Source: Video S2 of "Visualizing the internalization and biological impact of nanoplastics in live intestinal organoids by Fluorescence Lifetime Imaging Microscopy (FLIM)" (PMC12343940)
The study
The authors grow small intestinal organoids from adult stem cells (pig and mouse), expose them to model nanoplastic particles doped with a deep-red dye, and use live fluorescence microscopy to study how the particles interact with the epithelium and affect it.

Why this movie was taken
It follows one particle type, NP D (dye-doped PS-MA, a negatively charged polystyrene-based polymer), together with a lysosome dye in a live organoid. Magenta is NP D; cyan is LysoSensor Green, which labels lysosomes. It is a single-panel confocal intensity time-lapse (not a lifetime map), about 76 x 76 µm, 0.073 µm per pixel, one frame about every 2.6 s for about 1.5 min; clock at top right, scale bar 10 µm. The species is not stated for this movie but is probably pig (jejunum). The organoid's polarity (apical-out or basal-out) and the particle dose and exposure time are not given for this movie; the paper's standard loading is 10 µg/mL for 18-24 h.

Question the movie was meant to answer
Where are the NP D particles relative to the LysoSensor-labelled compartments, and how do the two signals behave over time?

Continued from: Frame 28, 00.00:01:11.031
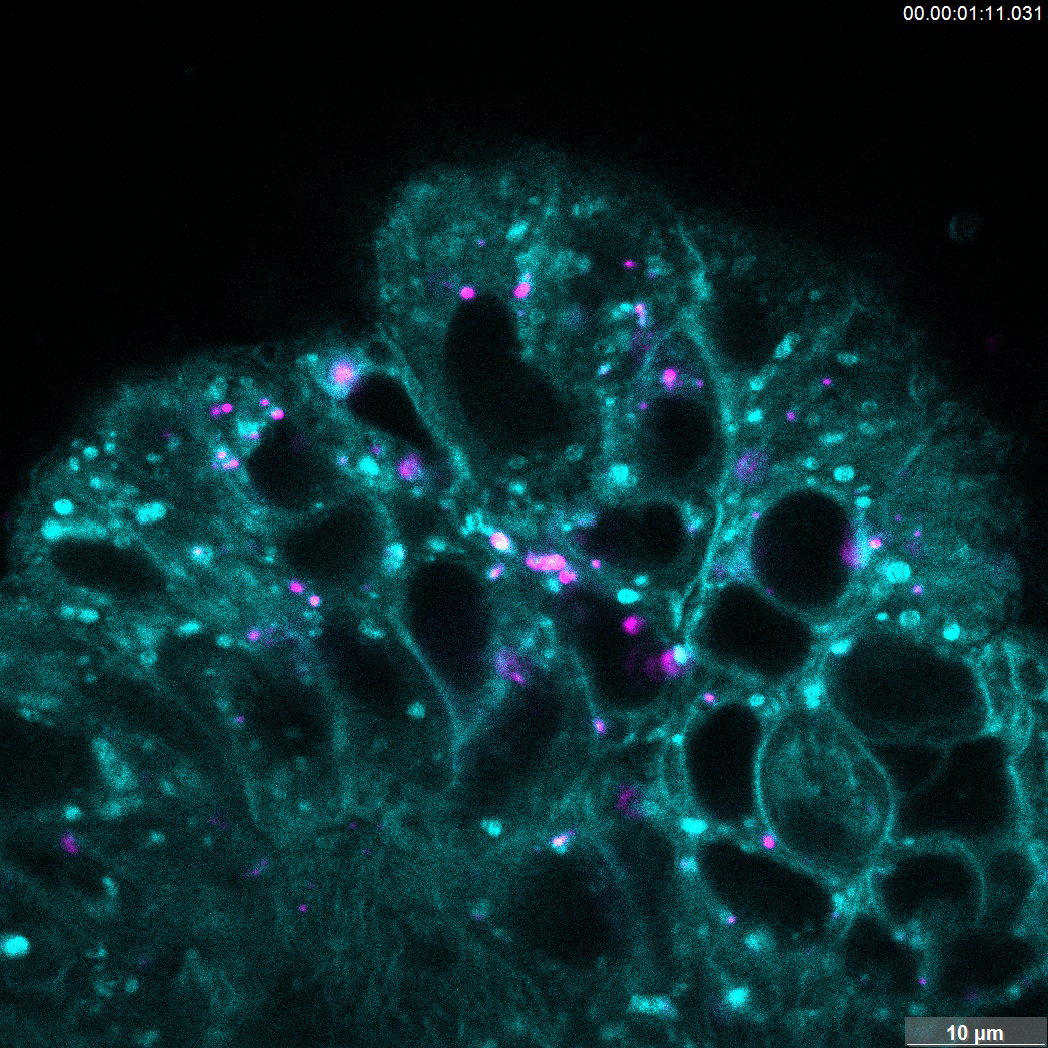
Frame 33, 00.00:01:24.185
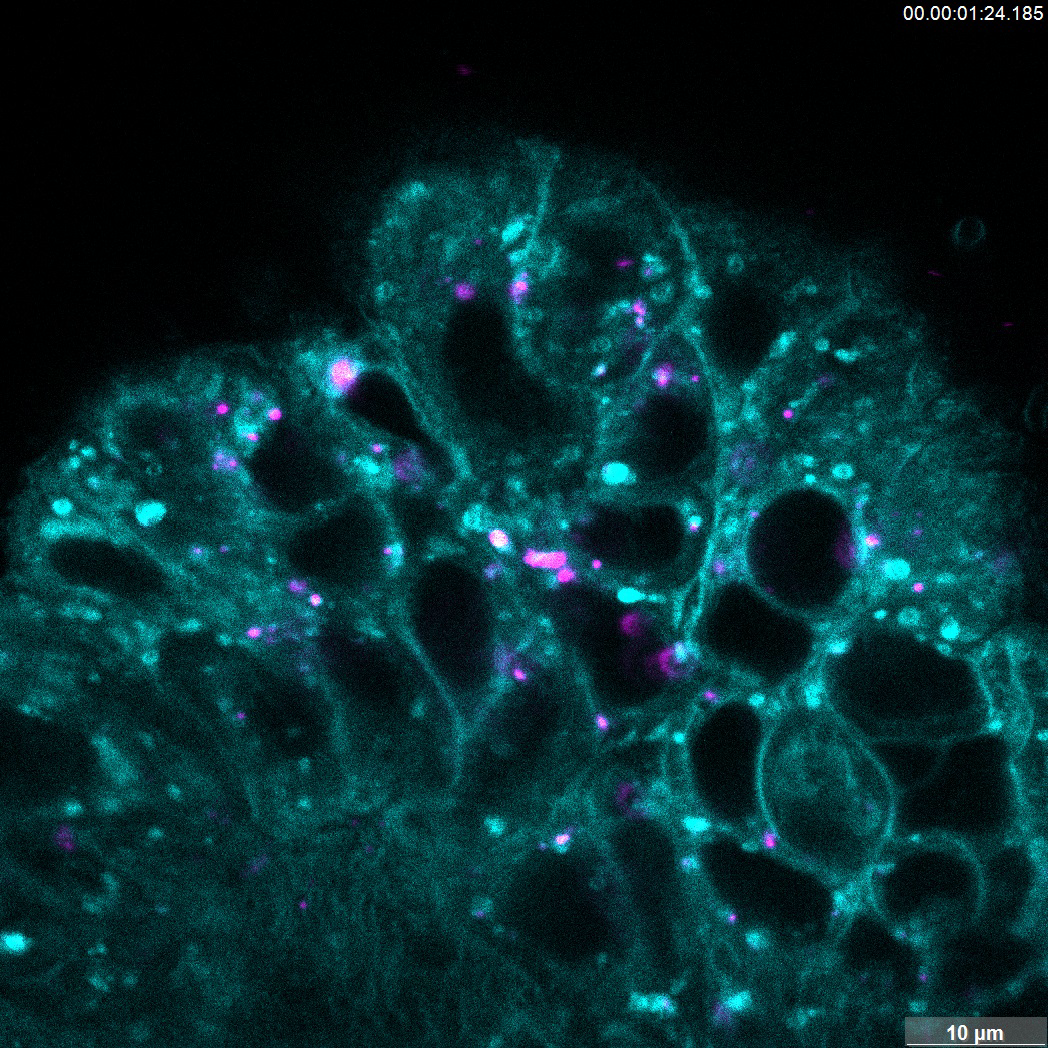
A lateral membrane, which began to emerge about half a minute ago, is now clear and changes how the uppermost region reads: the epithelium there holds two adjoining cells, not one. The membrane runs from the free surface down along the notched side of the dark compartment, so the notch is probably a neighbour's rounded edge pressing in or entering the section.

The section is still changing depth. Around 74 s isolated NP D puncta in several cells weaken together into haloes, while LysoSensor-rimmed vesicles and membranes sharpen. This could also explain why the acidic vesicle below the wedge-shaped cell's oval looks larger, and why the joined NP D punctum above it shows more LysoSensor and briefly resolves into two peaks again, arguing against complete fusion. New acidification need not be involved.

On the opposite flank, two close NP D puncta become one at the same 74 s step, most simply because one leaves focus. In the central group the smaller cluster stays double-positive, while the band is mostly NP D. In the oval below, NP D is reduced to haloes and its acidic neighbour dims. From the bright acidic vesicle at that oval's upper edge, a LysoSensor-positive strand about 1.5 µm long appears at 79-84 s; it could be a lysosomal tubule or a row of small vesicles. No NP D run demonstrates shared transport.

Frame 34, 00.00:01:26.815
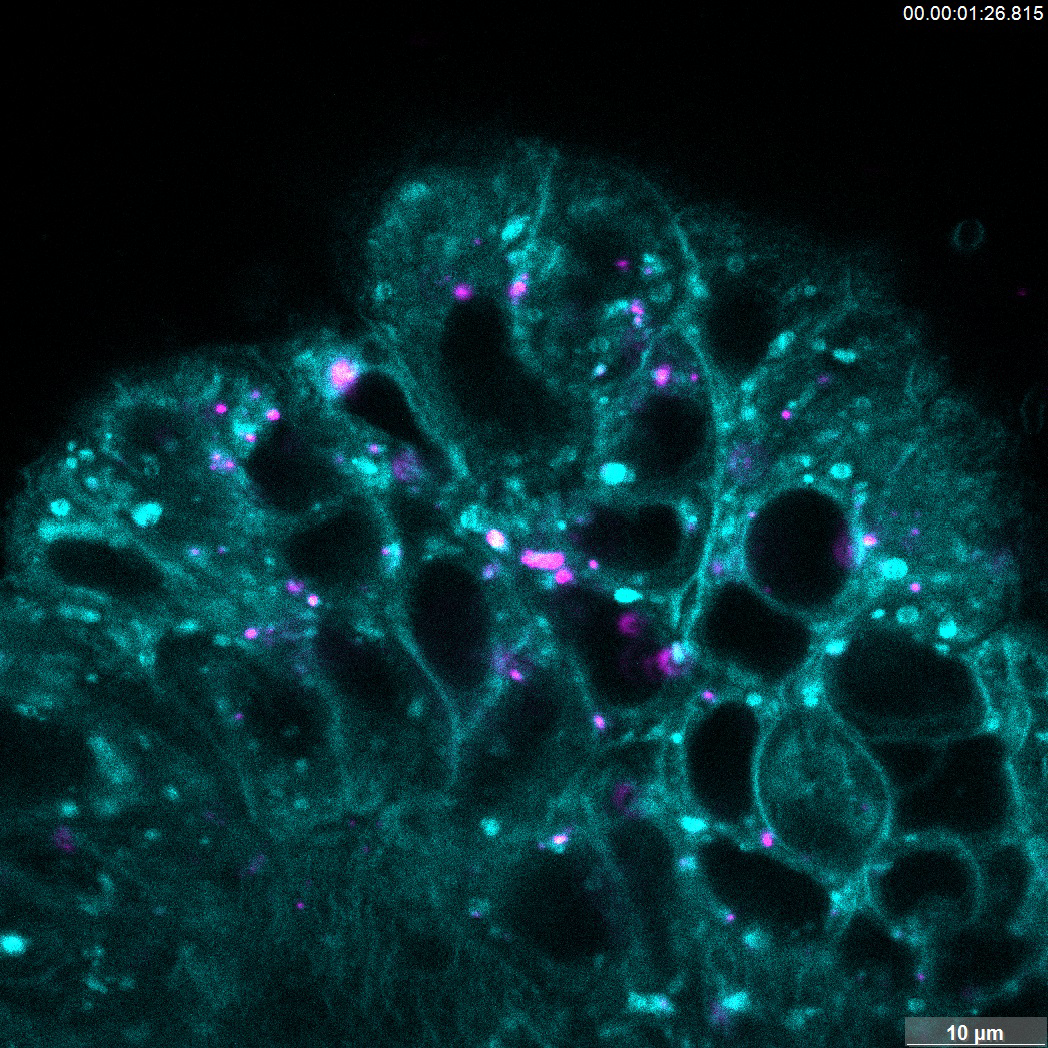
The cells hold their NP D arrangement over these last 2.6 s, as expected for confined cargo: no NP D cluster makes a directed run, and the whole wall shifts only 0.1-0.2 µm. In the central group the band stays mostly NP D and its smaller neighbour stays double-positive, with their spacing unchanged. In the oval below, the NP D patch and its acidic neighbour both brighten slightly, so the earlier dimming need not mean lost particles or lost acidity.

At the edge of the small oval just above, an acidic punctum keeps LysoSensor while its NP D weakens, and one hollow LysoSensor-rimmed vesicle in the large outer cell looks more filled. Both are single-frame changes that a slight shift in depth could produce. Outside, the specks are again in new places, consistent with free diffusion, unlike the retained cellular cargo.

Some NP D therefore lies with or against acidic compartments and much does not; delivery into lysosomes is plausible but not demonstrated here.

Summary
These organoid epithelial cells hold NP D in puncta, probably in endocytic vesicles or surface clusters, among many LysoSensor-positive acidic compartments. Uptake came before the movie, so only later handling is visible. NP D moved locally, without long directed runs. A compact cluster in the dark oval below the central group shifted about 1.3 µm by 8-10 s, slipped back slightly, then stayed confined. A small central punctum left its acidic neighbour by 8 s and met it again at 29 s, and two puncta in the wedge-shaped cell drew together at 60-66 s. The wall drifted almost 1 µm by 53 s, then partly returned. The optical section also changed depth, mostly after 26 s: dark ovals shrank or grew, membranes emerged, and NP D puncta in separate cells blurred into haloes together. Many signal changes therefore reflect sectioning rather than acidification or particle loss.

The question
Partly answered. About 30% of NP D puncta coincide with a LysoSensor peak, against about 5% when the positions are displaced by 2-3 µm, so the association is real but partial. It stays at 27-32% throughout. Only about one in eight acidic puncta has clear NP D within 0.4 µm. Individual contacts change: the smaller central cluster keeps both signals, while the band is mostly NP D by 53-60 s, and the oval's NP D and acidic spot come into focus at different times. No double-positive punctum makes a run that would demonstrate shared transport. In an endothelial cell line, carboxylated polystyrene particles colocalised strongly with lysosomes within 24 h (PMC3425083), so delivery is plausible. Here one drifting section cannot prove shared compartments, and LysoSensor reports acidity, not lysosomal identity.

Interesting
First, the depth drift acts as an accidental z-scan. In the smaller central cluster and in an NP D body near the flank's free surface, NP D and LysoSensor rise and fall together, as one loaded acidic compartment would. In the central band, NP D grows while its acidic spot fades, as stacked neighbours would. Confidence is moderate. Fast z-stacks with a LAMP1 marker would test it.

Second, hollow LysoSensor-rimmed vesicles become conspicuous in the large outer cell (47-87 s). Polystyrene nanoparticles induced large acidic vacuoles in a liver cell line (PMC12210384), but similar hollow vesicles appear in the companion NP B movie from its start, and here focus may simply have revealed them. The rims are clear; a particle effect is speculative. Compare vesicle size and ratiometric pH with and without NP D.

Third, a round, membrane-bounded body about 10-12 µm across persists among the deeper dark compartments. Its textured interior and darker area near one end look like a rounded whole cell, possibly dividing, dying or cut across. A comparable rounded cell is present in the study's particle-free organoid movie, so NP D is not needed to produce one. DNA, membrane and cleaved-caspase-3 labelling, with z-stacks, would identify it.

